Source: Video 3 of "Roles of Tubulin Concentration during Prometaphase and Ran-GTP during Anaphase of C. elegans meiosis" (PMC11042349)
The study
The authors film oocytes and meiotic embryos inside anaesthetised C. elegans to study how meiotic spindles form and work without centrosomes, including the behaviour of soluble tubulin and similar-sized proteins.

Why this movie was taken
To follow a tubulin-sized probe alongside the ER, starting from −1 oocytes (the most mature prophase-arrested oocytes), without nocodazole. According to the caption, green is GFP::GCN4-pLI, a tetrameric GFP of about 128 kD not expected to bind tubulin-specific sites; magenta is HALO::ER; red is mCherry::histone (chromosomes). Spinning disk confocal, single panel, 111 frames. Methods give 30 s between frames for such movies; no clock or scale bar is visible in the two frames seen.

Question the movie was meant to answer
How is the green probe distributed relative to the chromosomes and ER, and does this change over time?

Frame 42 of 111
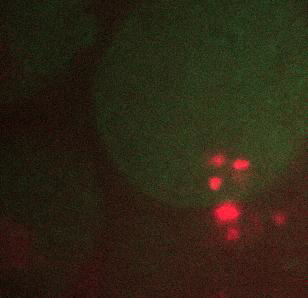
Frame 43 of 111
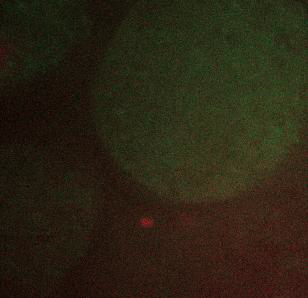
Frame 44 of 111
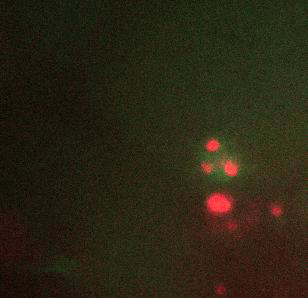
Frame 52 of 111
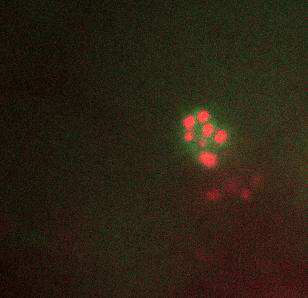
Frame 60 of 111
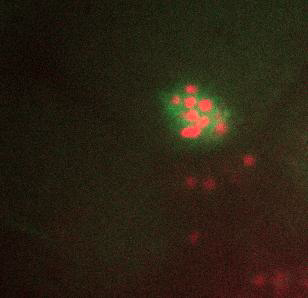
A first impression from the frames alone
Two sister anaphase products behave differently until the outer one enters the GFP-rich zone. The frames show the retained set as separate round bodies in a GFP halo at frames 44-48, while the outer set, about 55 contact-sheet pixels away, stays one bright compact mass without a comparable halo. After it reaches the zone (frames 51-52) it looks smaller, and by about frames 60-64 it is an elongated mass and then apparently separate bodies inside the zone. Both sets come from the same division, so chromatin alone does not set tubulin enrichment or chromosome individualisation. I infer that something local to the embryo cytoplasm is needed, such as an organelle-excluded volume, kinase activity or enough soluble tubulin, and that the bulge lacks it until the sets meet. The study's caption reports the merging; this before-and-after contrast within one embryo seems to go further.

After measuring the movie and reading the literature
Stray first polar body chromosomes rejoin the spindle
In one worm embryo, chromosomes sent toward the first polar body stayed in a tight clump with no tubulin halo, then slipped back, joined the second-division spindle and came at least partly apart there; a second embryo merged in a similar way.

What cannot be decided comes first. This file has no membrane marker, z-stack or genotype label, and each embryo joins its chromosomes once, so contact and elapsed time are confounded. Any cause is inference.

What is seen, in one embryo: the first meiotic division makes two chromosome sets. The inner set lies in a green zone (85-109 units against 47-49 in flanking cytoplasm) at frames 44-48. The outer set, 44-49 pixels away, is a saturated clump; green beyond its far side equals background. In 8 of 8 frames before and during contact it shows no intensity dip between sub-peaks, while 3 of 3 inner bodies do at frame 44. Near-side green then rises 47, 57, 81, 90 over frames 48-51. By frames 63-64, 9 of 11 and 10 of 10 peaks in the merged zone have dips; with six retained bodies, at least three or four outer chromosomes must be separate. Other frames are weaker (about 5 of 11 at frame 62, 3 of 11 at 65). Raw counts alone are not proof, because the detector finds 1-3 sub-peaks in the clump beforehand, and clipping could hide dips.

One further embryo (media-4) shows a clump that merges, with bodies in the zone rising from 3-5 to 6-8. It disagrees on two points: its clump has a green core, and a body protrudes 23-30 pixels outside the zone where green is 43-54.

The mechanism proposed by the first reader fares less well. In both embryos the inner chromosomes separate before the strong green zone exists: in the main movie at frame 34, when local green is 1.37 times flank, no higher than when compact at frames 28-29; in media-4 at frame 64, with a 177-pixel zone that later exceeds 3,000. Concentrated tubulin is therefore not shown to be needed for separation. Another local factor remains possible, as do spindle forces.

The ordinary explanation is failed polar body extrusion. Before contact the outer set resembles first polar bodies in Figs 1C, 2A and 5C. Afterwards it does what the paper reports in 5/16 depleted time-lapses and in 1/10 no-auxin controls. Labels on media-6 and media-7 suggest this file is Video 2 itself. Return of chromosomes after failed extrusion is also known in other worm mutants.

What remains beyond print, as far as I found, is one embryo's timed contrast before and after contact: a modest detail of a reported phenotype.

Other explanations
(a) A local cytoplasmic factor (kinase, organelle-free volume) missing from the bulge: about 35%, compatible with the best explanation. For: same division, different fate. Against: untested; protruding body in media-4. Its specific form, enough concentrated tubulin, is below 15%, because separation precedes the green rise in 2 of 2 embryos and the media-4 mass contains green.
(b) Time only: about 20%. Against: published polar bodies are compact at the same stage.
(c) Optical: already separate chromosomes hidden by clipping or defocus: about 20% as a full account. For: 8-20% clipping, single plane. Against: a similarly clipped merged zone shows dips in f63-64.
(d) Spindle microtubules pull the clump apart: about 45%, overlaps (a); not resolvable.
(e) Imaging stress causing the failed extrusion: about 15%; authors note 1/10 failures in no-auxin controls and say time-lapse imaging or background may contribute.

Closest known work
Nearest: PMC11042349 and its journal version PMC11222656 (both opened): same event, probably this movie. Left as new: only the timed contrast, compact without halo before contact and at least partly separate after, in 1 embryo.
PMC7571700 (opened): in one C. elegans mutant class, 3 of 11 oocytes pinched then released chromosomes into the oocyte cytoplasm. Same: return after failed extrusion. Differs: no separation or tubulin measurement in passages read.
PMC8786303 (opened): review of Ki-67 and reversible chromosome clustering. Differs: mitosis, not worm meiosis.
PMC10156168 (opened): PLK-1 and polar body extrusion; no merging in passages read.
PMC10569601 (listed in a check, not opened): polar body ring mechanics.

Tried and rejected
Red bleed-through as source of the green pattern: rejected, a few units only. Raw blob counts as proof of splitting: withdrawn, because the same detector finds 1-3 sub-peaks in the mass before contact; replaced by a dip test that finds the retained bodies (3 of 3, f44) and none in the outer mass. Green zone as precondition for separation: came out against. Conversion to seconds or micrometres: not done, no clock or scale bar.

